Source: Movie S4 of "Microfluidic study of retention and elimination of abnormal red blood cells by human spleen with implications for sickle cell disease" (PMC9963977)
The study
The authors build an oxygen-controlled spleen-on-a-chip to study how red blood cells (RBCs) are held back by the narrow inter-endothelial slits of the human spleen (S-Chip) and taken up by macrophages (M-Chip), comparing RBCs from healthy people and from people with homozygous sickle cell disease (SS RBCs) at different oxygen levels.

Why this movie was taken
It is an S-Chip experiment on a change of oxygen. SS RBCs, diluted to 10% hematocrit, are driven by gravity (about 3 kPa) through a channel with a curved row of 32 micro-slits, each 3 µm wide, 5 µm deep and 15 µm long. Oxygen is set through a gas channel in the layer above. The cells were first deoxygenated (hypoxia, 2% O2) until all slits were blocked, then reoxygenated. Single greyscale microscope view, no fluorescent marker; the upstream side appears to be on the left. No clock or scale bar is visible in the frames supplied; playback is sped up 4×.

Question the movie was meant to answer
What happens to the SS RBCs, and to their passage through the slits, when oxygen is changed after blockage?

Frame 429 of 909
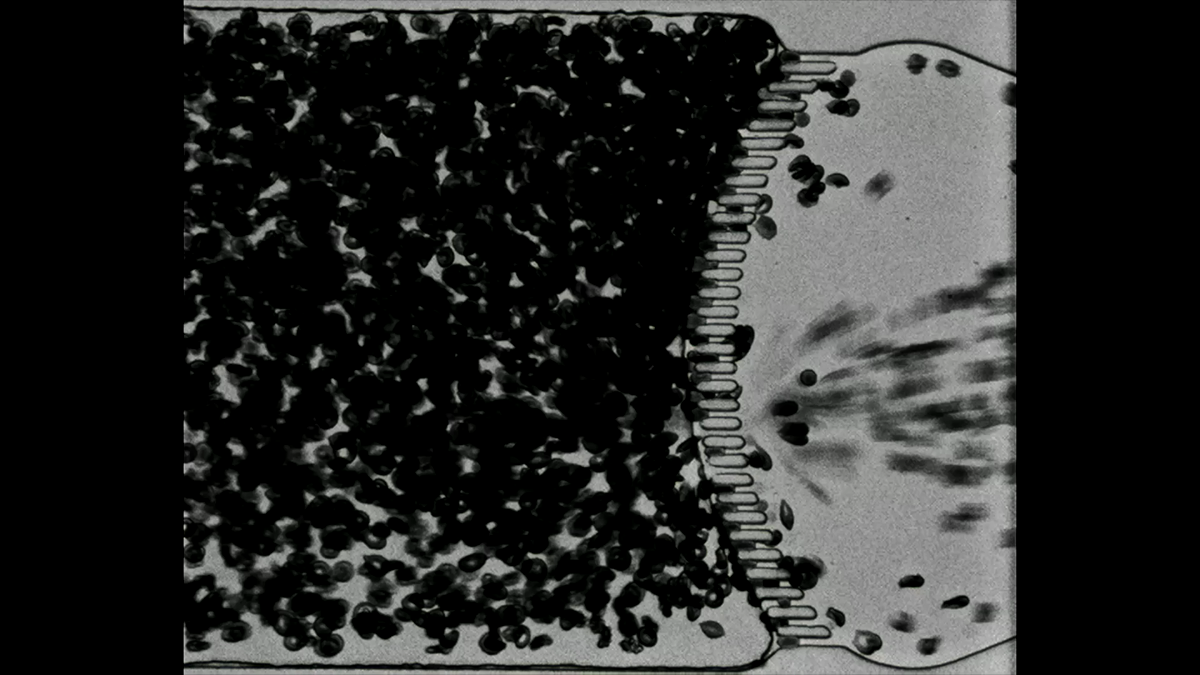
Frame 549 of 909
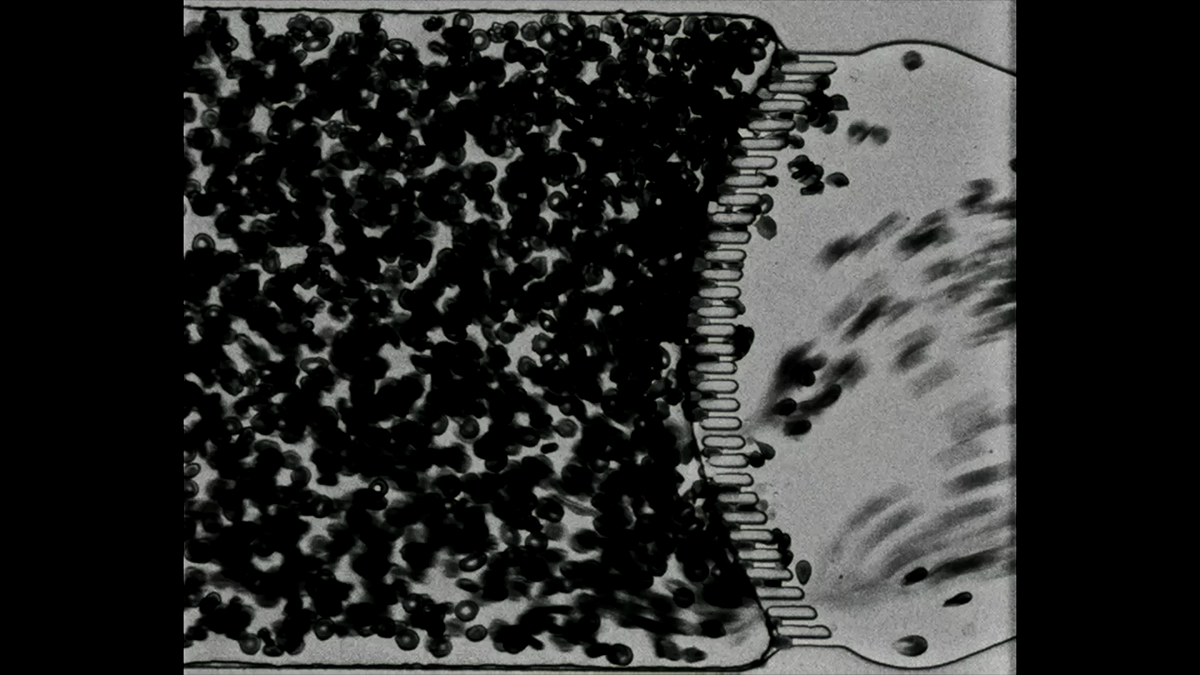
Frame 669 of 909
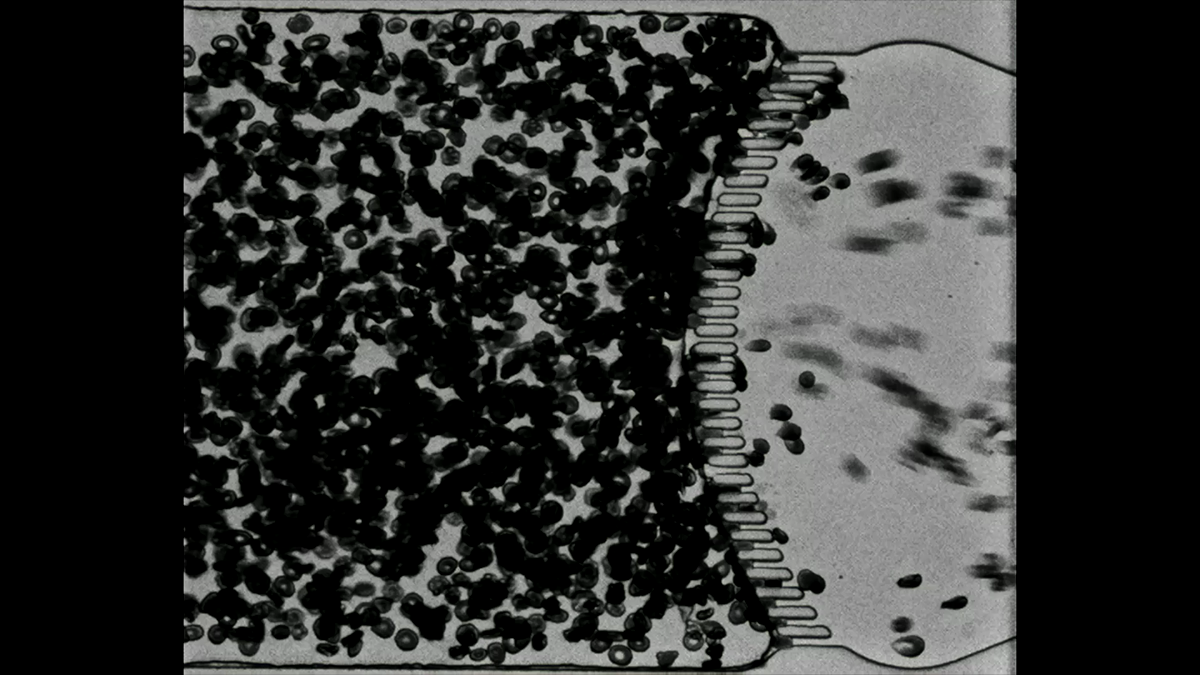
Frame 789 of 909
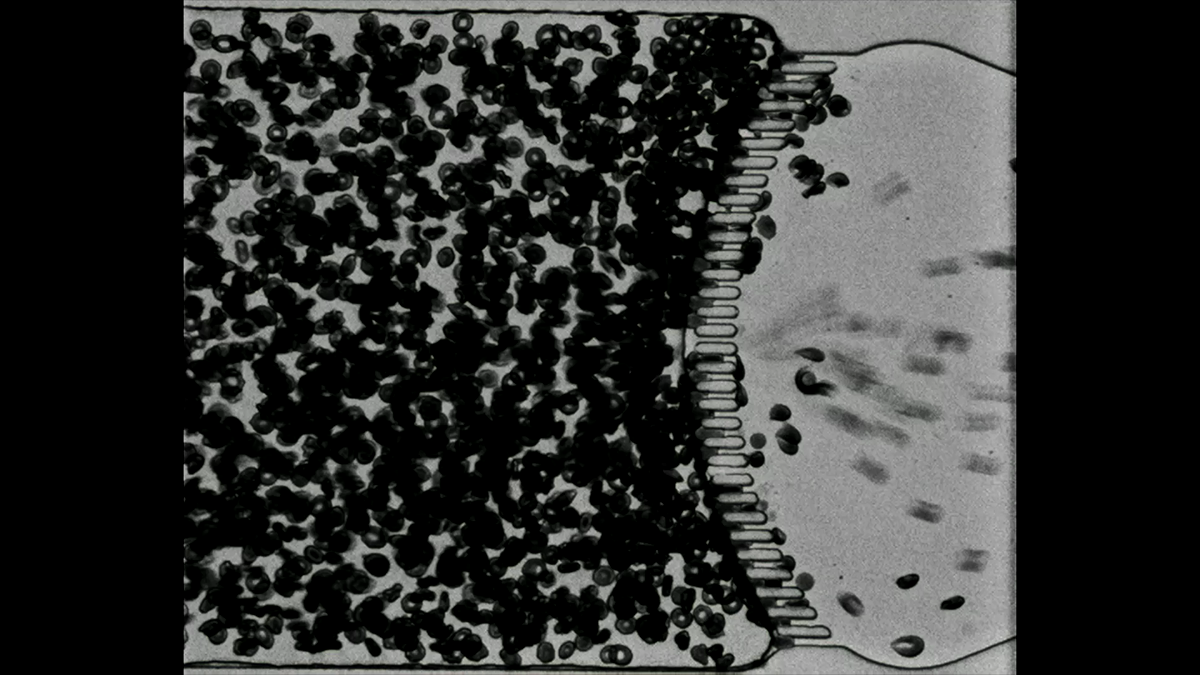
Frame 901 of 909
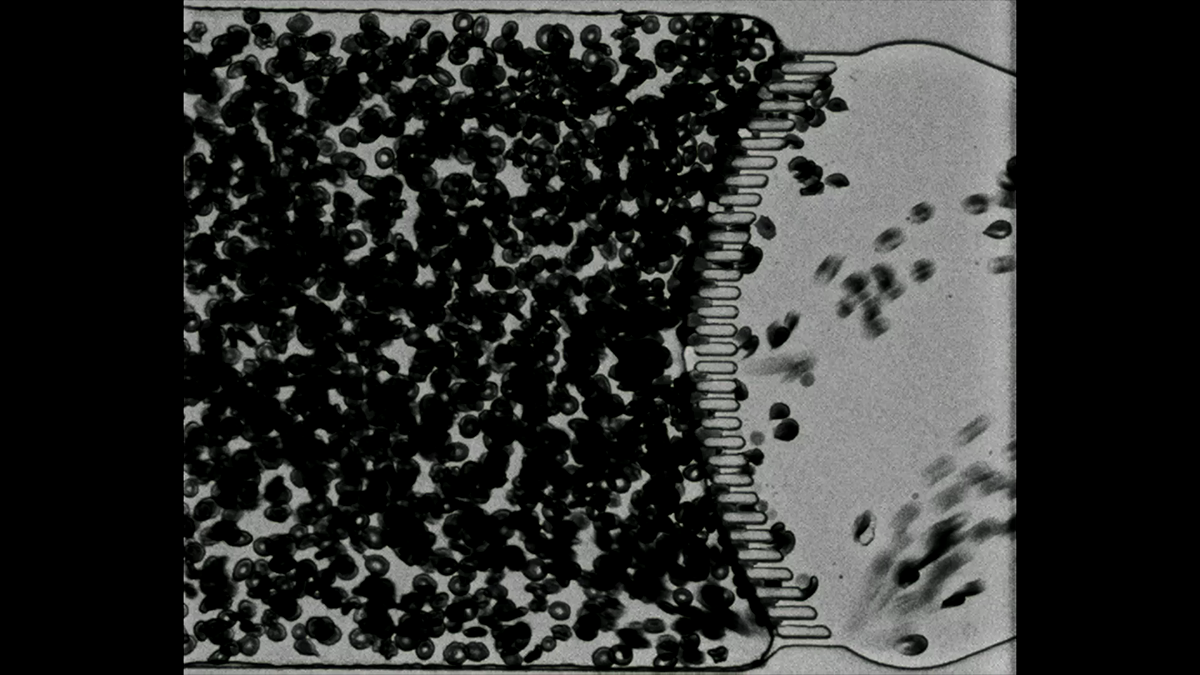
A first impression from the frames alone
Conduction narrows again under oxygen: a possible slow second obstruction after the hypoxic one is relieved. Seen: cells leave along much of the row at frame 335. From about frame 412 outflow is confined to one to three slit groups, and the upper slits fall mostly quiet, though they release occasional batches. Upstream crowding stays high while most resolvable cells are discs. Inference: a minority of cells that do not recover (crenated, angular, irreversibly sickled or membrane-damaged) may build up at the mouths by filtration, so reversing hypoxia would expose a second, oxygen-insensitive retention. Crowding alone is the main rival, but according to the notes oxygenated healthy cells crowd as densely yet leave along nearly every slit.

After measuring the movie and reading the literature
Slits reopened by oxygen clog again
In one movie, after oxygen frees sickle cells that had blocked a row of artificial spleen slits, outflow narrows and weakens again although oxygen is back; the source paper already describes and plots this re-clogging, and the movie does not show which cells cause it.

What cannot be settled comes first. The movie does not show which cells re-block the slits, carries no pressure record, and has no same-donor sickle blood kept oxygenated at equal density. The cause is therefore inferred.

What is seen, in this one movie, is clear. When oxygen dissolves the plug of sickle cells, outflow spreads along the slit row, peaks at frames 317-400, then narrows and weakens. Using the 121 distinct exposures, lanes carrying cells downstream fall from 24 of 32 at the peak to 19 and then 15, and cell darkness from 0.40 to 0.21. A near-outlet measure with another background falls from 16 to about 6. Upstream density barely changes, and the decline remains when density is held constant (partial correlation -0.69). The decline is gradual, partly rebounds at 811-850, and does not single out the upper slits. Total flow also fluctuates, with near-still cells around frames 369 and 821.

Crowding alone does not do this to healthy cells: at matched density, Movie S1 keeps about 31 lanes against 19 late in S4. The likeliest cause is filtration of sickle cells that are too stiff for the slits even with oxygen. The paper shows never-hypoxic sickle blood losing slits to about 25% open by 60 s (Fig. 2K) and below 20% by 90 s (Fig. S3C), and its model treats 20.6% of such cells as unable to pass.

Some measurements speak against this simple account. Movie S2, oxygenated sickle blood that was never hypoxic, keeps about 26 lanes at a density where late S4 has 16, apart from a brief near-outlet dip. That leaves room for a residue specific to hypoxia, as the reader suggested, but it is one movie against one, and S2 starts from a clean chip. Three of nine inlets that closed at 350-420 reopened later, so closure is not always permanent; six did not. Apparent synchronous closure failed its test (p=0.23).

The reader's specific culprits, crenated, irreversibly sickled or damaged cells, are not shown: the mouths are too dark. The central finding is already in print. Citing this very movie, the authors write that slits 'gradually became obstructed again by cells from upstream', and Fig. 2L plots the rise to about 40% and fall below 20% (n=5). The movie caption mentions only unblocking, which may be why it looked unreported. What remains is per-slit detail from a single movie.

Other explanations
(a) Collective clogging and unclogging by mostly passable but stiffer sickle cells, about 15%. For: batch release, 3 of 9 closures reversed. Against: healthy cells at matched density do not narrow; closures not significantly synchronous (8 in the busiest 45 frames against 6.9 expected, p=0.23). S1 does not exclude jamming that needs stiffer cells.
(b) A hypoxia-specific residue: cells left unable to recover, or plug remnants, closer to the reader's idea, about 10%. For: S4 narrows where never-hypoxic S2 at matched density does not. Against: the paper shows never-hypoxic SS blood also losing slits (Figs. 2K, S3C); the S4/S2 difference is one movie against one, donors unknown.
(c) Falling or fluctuating driving pressure, about 7%. For: near-still cells around 369 and 821; output falls with lanes. Against: fast streaks persist late. Untested, no pressure record.
(d) Incomplete reoxygenation or re-sickling, about 2%: resolvable late upstream cells are mostly discs; oxygen not shown.
(e) Artefact, about 1%: duplicates removed; two bands and three backgrounds agree; S1 reads near 32 lanes on the far-downstream measure.

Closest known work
Nearest, opened: PMC9963977, the source. Same re-obstruction, same movie, same kind of quantity plotted. Left as new: only per-slit detail (some closures reverse, batch release) and the matched-density comparison, each from one movie.
PMC9803713 (passages opened): rigid particles in parallel tapered microchannels clog by sieving, bridging, then cake; no blood, oxygen or deformable cells.
PMC5367819 (listing only, a check, not opened): model in which SS cells pass microgates when oxygenated; no second obstruction in the opening.
PMC10752522 (listing only, checks, not opened): sickle-cell splenic macrophage retention, not slits.
PMC9284186 (listing only, a check, not opened): repeated slit passage makes RBCs less deformable; no sickle reoxygenation in the opening.

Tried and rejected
Synchronous inlet closure at 360-390, suggested by a kymograph: p=0.23, rejected. Fixed-threshold open-inlet count: unreliable, replaced by step detection. Slit-content persistence script failed with an error. Upstream smear ratio gave no clean velocity trend, so pressure normalisation was not achieved. Persistently quiet upper slits: not borne out. The first S2 background (10th percentile over the whole filling sequence) could count late-stuck cells as flow; redone locally, S2 still rises from 17.5 to 27.1 lanes. Searches found no independent report of slit re-obstruction after reoxygenation.

